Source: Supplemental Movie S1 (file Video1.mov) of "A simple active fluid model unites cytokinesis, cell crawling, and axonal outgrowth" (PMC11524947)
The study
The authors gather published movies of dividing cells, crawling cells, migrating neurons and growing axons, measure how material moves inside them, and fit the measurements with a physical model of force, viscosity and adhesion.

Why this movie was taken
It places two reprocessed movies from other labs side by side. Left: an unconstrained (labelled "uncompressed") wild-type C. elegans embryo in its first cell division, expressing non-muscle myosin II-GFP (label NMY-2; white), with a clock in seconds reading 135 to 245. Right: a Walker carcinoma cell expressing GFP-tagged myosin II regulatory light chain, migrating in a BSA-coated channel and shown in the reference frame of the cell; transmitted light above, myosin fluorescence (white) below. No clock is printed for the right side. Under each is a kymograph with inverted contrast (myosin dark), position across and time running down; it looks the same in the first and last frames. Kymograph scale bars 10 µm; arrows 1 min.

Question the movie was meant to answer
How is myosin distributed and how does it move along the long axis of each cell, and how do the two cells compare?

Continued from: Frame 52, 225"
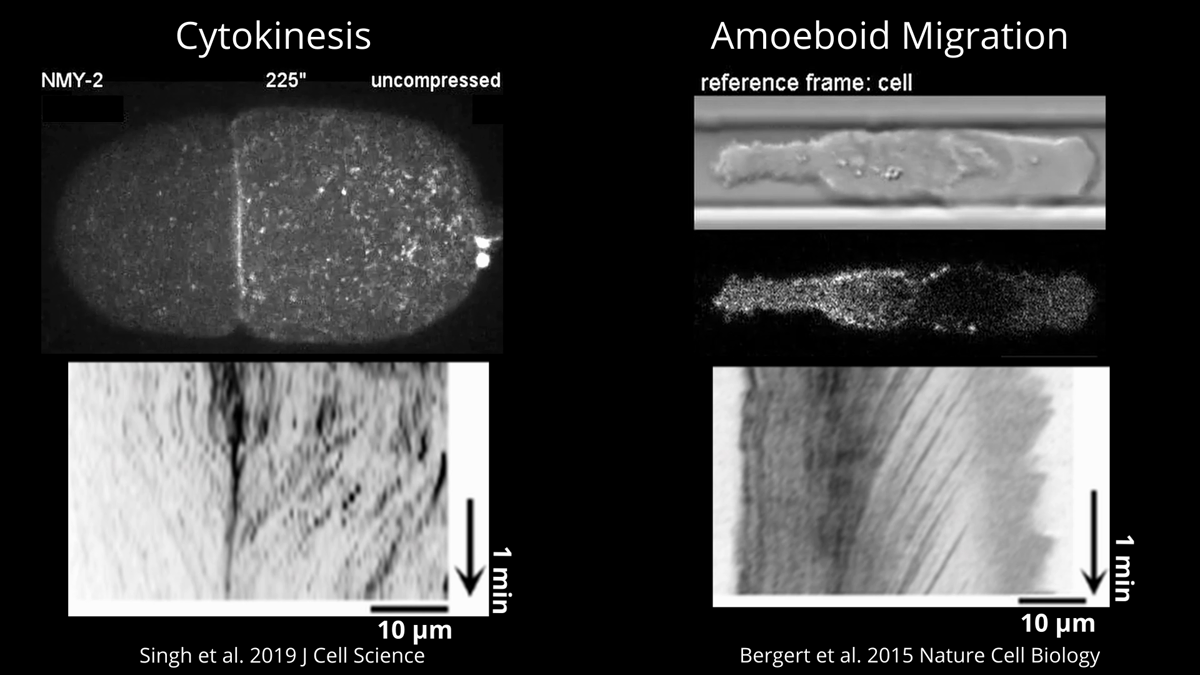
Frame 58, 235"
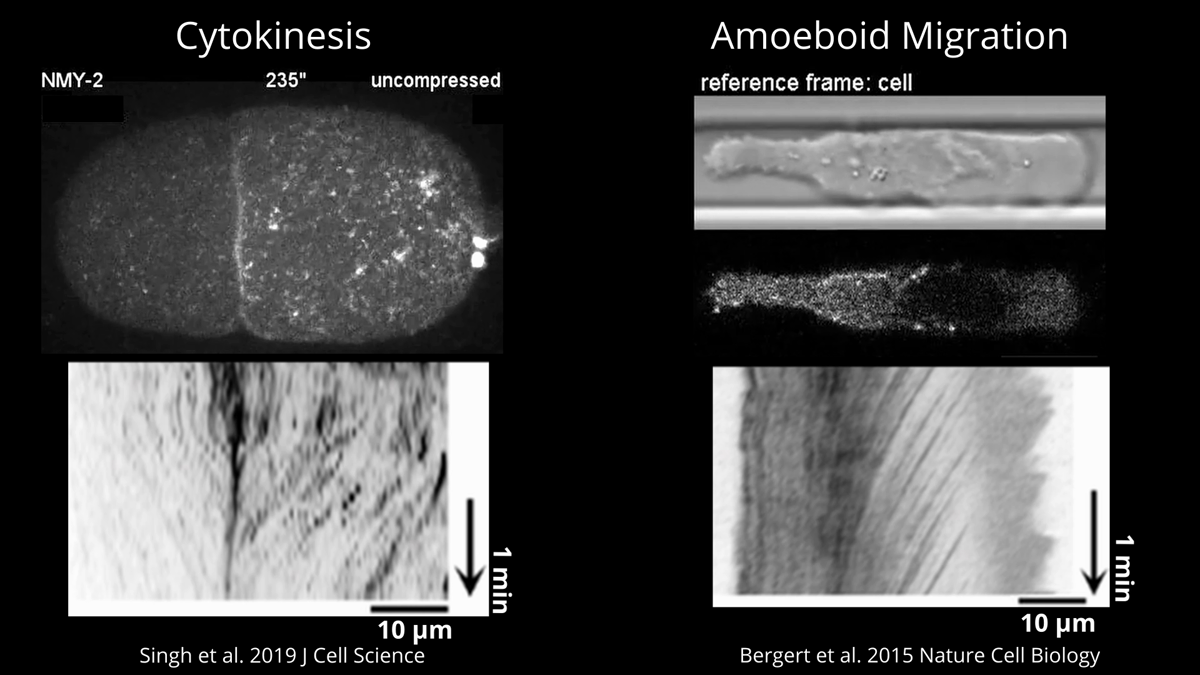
The zygote is bringing its third myosin pulse to a peak, confirming the start seen at 225 s. Scattered NMY-2 foci grow and merge by 230 s, then condense by 235 s into a few bright clusters, two toward the anterior pole and one near the equator. Local contraction probably draws cortex together there while more myosin is recruited. Equatorward flow has not stopped: between 230 and 235 s the anterior cortex still moves about half a micrometre, roughly as fast as 20 s earlier, so gathering is laid over a steady drift. The ring dims and becomes ragged despite the nearby clusters, from unloading or sinking, and ingression remains slight.

The Walker cell's lobe rounds off and retreats while cortex behind it keeps flowing. Myosin foci on both margins move 2.5 to 3 µm rearward, the interior granules about 2 µm and the granule in the lobe about 1 µm. The channel wall slides back as far as the foci, so the marginal cortex is again at rest on the channel while the interior advances past it. The front and rear also shift back roughly 1 µm in the frame, probably from imperfect cell tracking. The depleted zone widens rearward as its bordering cortex falls behind, and the rear narrows, probably through contraction.

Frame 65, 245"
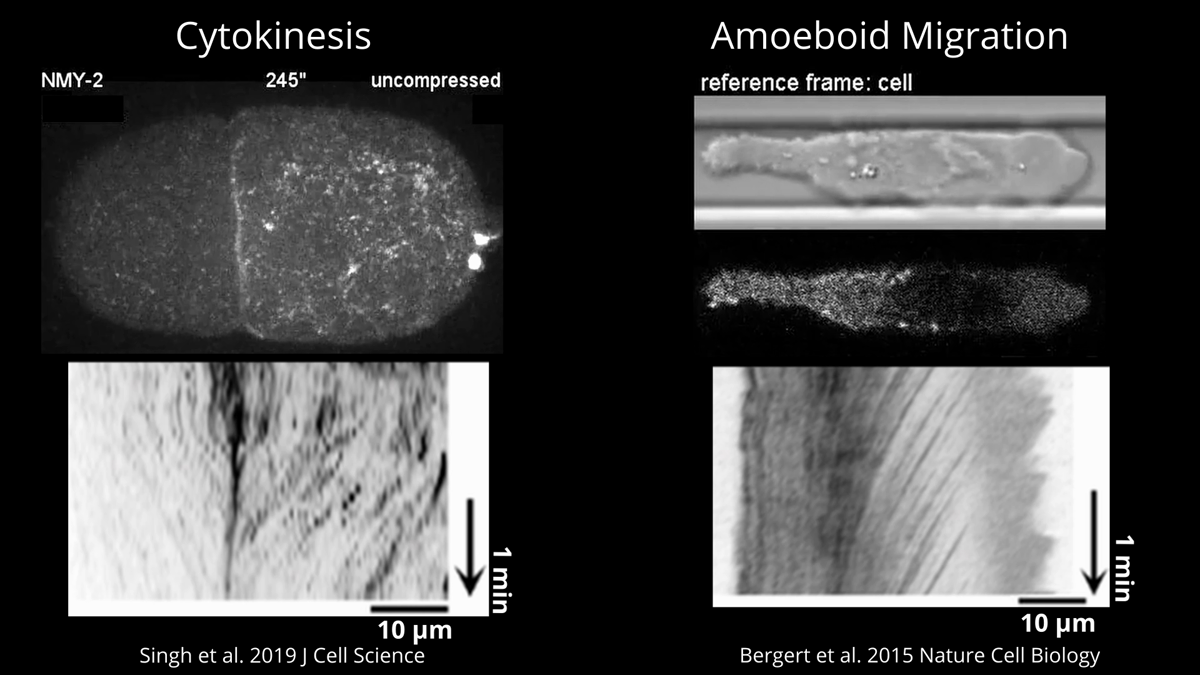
The zygote is ending its third myosin pulse. The NMY-2 clusters stay bright at 240 s, then by 245 s the one nearest the anterior pole has broken into scattered foci while the middle one has loosened into an oblique trail, probably through disassembly and relaxing contraction. Surviving foci move just under 1 µm equatorward, so slow flow outlasts the pulse. The ring remains a thin, dim line, and the notches are still shallow, so most ingression lies beyond this recording.

The Walker cell pushes out a narrow new tip beside a shoulder, with diffuse myosin reaching 1 to 2 µm farther forward, probably another bleb. Myosin foci on both margins move about 2.5 µm rearward, the interior granules about 1.5 µm and the lobe's granule under 1 µm. Marks on the channel wall slide back about as far as the foci, so the marginal cortex stays put in the channel while the rest of the cell moves forward past it. Two neighbouring foci keep their spacing, as expected if a connected cortex carries them. Thus the Walker cell sustains one-way flow in its own frame, while the zygote's converging flow is overlaid by pulses and turnover.

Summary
Both cells are driven by a contractile actomyosin cortex, which flows toward an equator in the zygote and rearward, in the cell's own frame, in the Walker cell. In the zygote, NMY-2 begins as a patchy equatorial band (135 s), compacts first on one side (145 s), closes the gap (155 s) and forms a narrow line by 165 s. Cortex converges from both halves, fastest around 150–160 s (about 0.2 µm/s on the anterior side), then at roughly 0.1 µm/s, and slows to a crawl by 245 s. Many foci fade before arriving. Anterior myosin clusters gather and disperse around 160–185, 195–215 and 225–245 s, probably as contractile pulses. The ring's brightness halves between 155 and 245 s while both halves of the embryo keep theirs, so unloading or sinking out of focus is likelier than bleaching. The notches reach only about 1.5 µm by 180 s and then hardly deepen. Very bright NMY-2 bodies form outside the anterior pole between 165 and 195 s.

The Walker cell stays polarized throughout. Its front repeatedly bulges and retreats (around 155, 185, 215 and 245 s on the embryo's clock), probably by blebbing. Behind the front, myosin foci appear along the margins and move rearward into the myosin-rich mid-body, while interior granules follow more slowly.

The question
The movie answers this clearly for pattern and direction, but only partly for comparison and cause. In the zygote, NMY-2 peaks at the equator and is richer in the probable anterior half (135–165 s). Kymograph tracks converge from both sides at similar speeds, most conspicuously from the brighter anterior. In the Walker cell, myosin is concentrated in the rear and mid-body, depleted behind the front and diffuse in the lobe (195, 215, 245 s). Its tracks run one way rearward, then steepen as they slow in the body. Thus both flows run toward myosin-rich cortex. The Walker flow is also locomotion seen from the cell: marks on the channel wall slide back about 20 µm over the movie, and marginal foci keep pace with them. The movie does not test whether myosin gradients drive either flow.

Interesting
1. The anterior cortex pulses about every 30 s while the ring is assembled, close to the RhoA oscillation reported for this zygote [PMC5354522]. Pulsed RhoA activity may persist alongside ring signalling. Confidence is moderate, since only three rounds are visible, each at different sites, and single foci themselves last about 30 s [PMC6803361]. Imaging a RhoA biosensor with NMY-2 would test it.

2. The ring shifts just under 1 µm toward the probable posterior and bends between about 180 and 230 s; the kymograph midline slants too. Stronger anterior contraction could raise pressure on that side, or the embryo could be rotating or furrowing unevenly. The shift is fairly certain, its cause is not. Three-dimensional imaging and laser cuts on either side of the ring would help.

3. The Walker cell's marginal cortex barely slips on the channel. Over 165–195 s a marginal focus moves back about 7 µm in the cell frame and wall marks 5.5 to 7 µm; another pair agrees within 1 µm late in the movie. A companion movie of the same cell in the channel frame shows foci standing still. Granules move back only about 11 µm in all, so they advance some 10 µm along the channel, loosely coupled to the cortex. Confidence in the stationary cortex is high. Repeating this in channels with lower friction would test how much grip the cell needs.

